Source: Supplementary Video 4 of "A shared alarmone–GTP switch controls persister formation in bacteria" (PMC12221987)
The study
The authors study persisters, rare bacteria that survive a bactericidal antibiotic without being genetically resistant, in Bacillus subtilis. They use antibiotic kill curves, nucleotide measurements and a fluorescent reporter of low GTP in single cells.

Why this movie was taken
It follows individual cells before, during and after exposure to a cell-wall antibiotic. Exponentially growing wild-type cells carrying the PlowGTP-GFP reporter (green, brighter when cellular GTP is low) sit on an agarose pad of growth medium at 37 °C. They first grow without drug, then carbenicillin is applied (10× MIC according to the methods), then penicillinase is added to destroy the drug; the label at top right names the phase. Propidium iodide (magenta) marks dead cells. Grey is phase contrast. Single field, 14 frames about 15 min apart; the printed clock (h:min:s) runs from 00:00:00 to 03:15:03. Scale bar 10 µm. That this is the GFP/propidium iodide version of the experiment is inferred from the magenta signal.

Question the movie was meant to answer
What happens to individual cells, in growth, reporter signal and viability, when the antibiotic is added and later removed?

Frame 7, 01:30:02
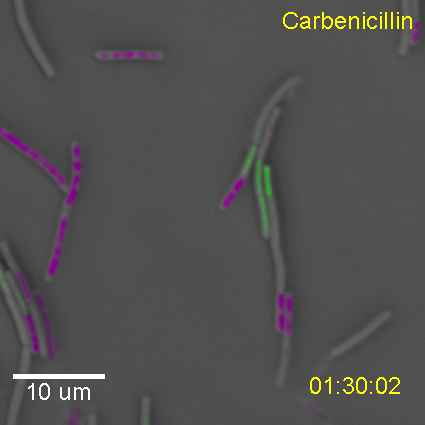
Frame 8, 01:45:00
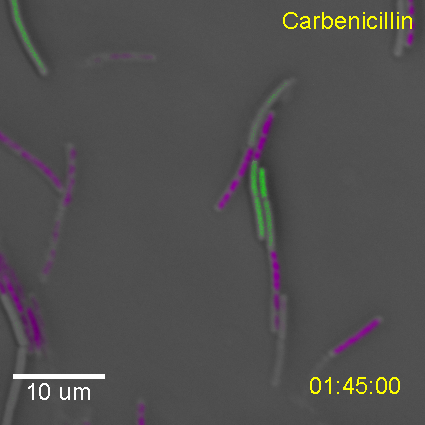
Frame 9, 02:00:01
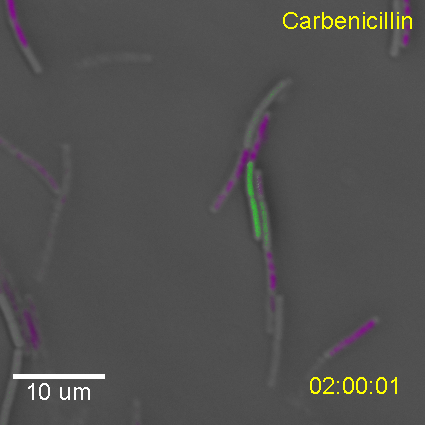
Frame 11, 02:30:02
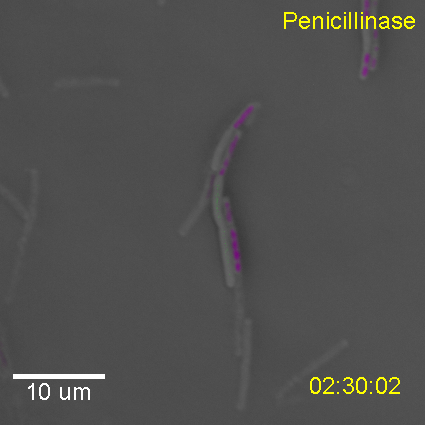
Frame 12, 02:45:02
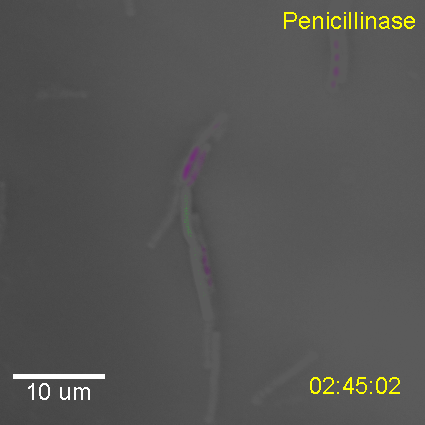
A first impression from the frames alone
Survivors apparently elongate under the carbenicillin label while PlowGTP-GFP is at its peak. Seen: between 02:00 and 02:15 the free end of the lower survivor advances by roughly half a micrometre while neighbouring corpses keep their positions, so drift is an unlikely cause. The reporter is at its brightest at 02:15. Known: beta-lactams usually kill cells that build wall, and low GTP is expected to go with slow growth. Inference: either the cells tolerate some wall expansion under drug, local drug was already falling, or bright GFP is a memory of an earlier low-GTP state. Each option changes how survival is read: it might be tolerance with slow growth rather than full dormancy.

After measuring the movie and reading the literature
Surviving bacteria lengthen just before drug removal is labelled
In one field, the only two linked Bacillus cells seen to survive stalled for about 45 minutes and then lengthened by the last frame marked 'Carbenicillin', but the paper's own figure places that frame after antibiotic removal, so the movie cannot show growth in the presence of active drug.

The deciding facts, when penicillinase was added and how much active drug remained at the cells, are not in the movie or in the passages read, so growth in active carbenicillin is neither shown nor excluded. The matter is of interest because beta-lactams usually kill bacteria that are building wall.

The lengthening itself is real, in 2 of 2 linked cells, which are one pair in one field and one 15-minute interval. Between 2:00 and 2:15 the free tip advances about 5 px (0.5-0.6 µm) at nine measurement settings, while six dead-cell templates shift 0.4-2.1 px the other way. The upper end also moves outward with the septum fixed, and the pair gains 0.9-1.2 µm, or 11-15%. Width does not increase. A neighbouring GFP-positive cell keeps its lower end, although its GFP edge varies by a few px at the top. The displayed reporter signal peaks at 2:15.

The pair had nearly stopped growing from about 1:15-1:30 to 2:00, and afterwards it lengthened continuously to 3:15. That is arrest followed by restart, not slow growth throughout treatment.

The labels conflict. Extended Data Fig. 9b shows this field, and the image matching frame 10 by eye sits under 'Antibiotic removal', whereas the movie calls it 'Carbenicillin'. Evidence for the movie label is that the field jumps about 41 px and frame-wide green falls about 40-fold only between frames 10 and 11. Against that, carbenicillin addition caused only about a 4 px shift.

Ordinary regrowth once the drug had lost effect is the best reading (about 60%); elongation in active drug remains possible (about 30%); stretch or measurement error are unlikely (about 5% each). Bright GFP at restart may be carry-over, since Methods mention unstable GFP only for another reporter. However, the signal still rises during the lengthening, so pure carry-over is not established.

No other movie includes drug removal; Video 1's single isolated survivor does not lengthen in drug. The paper already states that bright survivors regrow after removal, and it plots length only for entry without antibiotic in the pages read. E. coli persisters elongating in ampicillin are the nearest precedent for the stronger reading. What is left is the restart timing of one pair and a labelling conflict, so frame 10 should not be cited as growth under carbenicillin.

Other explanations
1. Elongation with active carbenicillin present (about 30%). For: the movie label; the field jump and GFP collapse fall after frame 10; E. coli persisters are reported to elongate in ampicillin. Against: the same pair shows almost no growth in the preceding 45 min of drug; the figure puts the frame in the removal phase. Drug activity not measured.

2. Measurement or display artefact (about 5%). For: GFP-edge lengths vary by a few px in the neighbour. Against: the colour-free rim gives the same advance at nine settings; corpses move the other way.

3. Passive stretch or swelling (about 5%). For: only one interval under the drug label. Against: no width increase, neighbour's lower end fixed, and lengthening continues as growth.

READER'S SUB-READINGS: 'tolerance with slow growth rather than dormancy' is not supported for this pair, since it was stalled for most of treatment. 'Local drug already falling' is compatible but untested. 'GFP as memory' is plausible but untested. GFP must not be compared across 10->11: the roughly 40-fold frame-wide fall far exceeds the about 1.25-fold length gain, suggesting an acquisition or display change, with cell death contributing.

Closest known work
Nearest for these cells: PMC12221987 (source, opened). Same cells; regrowth after removal stated. It differs in giving no length trace and in the phase label for frame 10.

Nearest for growth in drug: PMC12074638 (passages opened). E. coli persisters that were growing before ampicillin ranged from arrest to continuous growth with L-form-like shape. Same: some survivors elongate under a beta-lactam. Differs: organism, device, L-form shapes; here rods that first stall.

PMC12864937 (passages opened): most surviving uropathogenic E. coli were growing beforehand, were about 1.5-fold larger at washout and elongated further. No GTP reporter.

PMC11722536 (preprint of source, passages opened): same claim as source.

PMC10090945 and PMC6853874: abstracts only.

LEFT AS NEW: only the restart timing of one pair at peak displayed reporter signal, and the figure/movie label conflict.

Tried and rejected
Drift rejected: corpses move the opposite way. GFP-threshold effect rejected: colour-free rim at nine settings and three GFP thresholds agree. Swelling: no width increase. Timing penicillinase from field jumps: jump lies at 10->11, but the carbenicillin step has none, so indecisive. Several corpse templates after frame 10 gave discordant shifts and were not used. Pre-drug growth rate of this strand was viewed but not measured. Figure-to-frame match was by eye. Searches 29 and 30 gave no closer precedent.

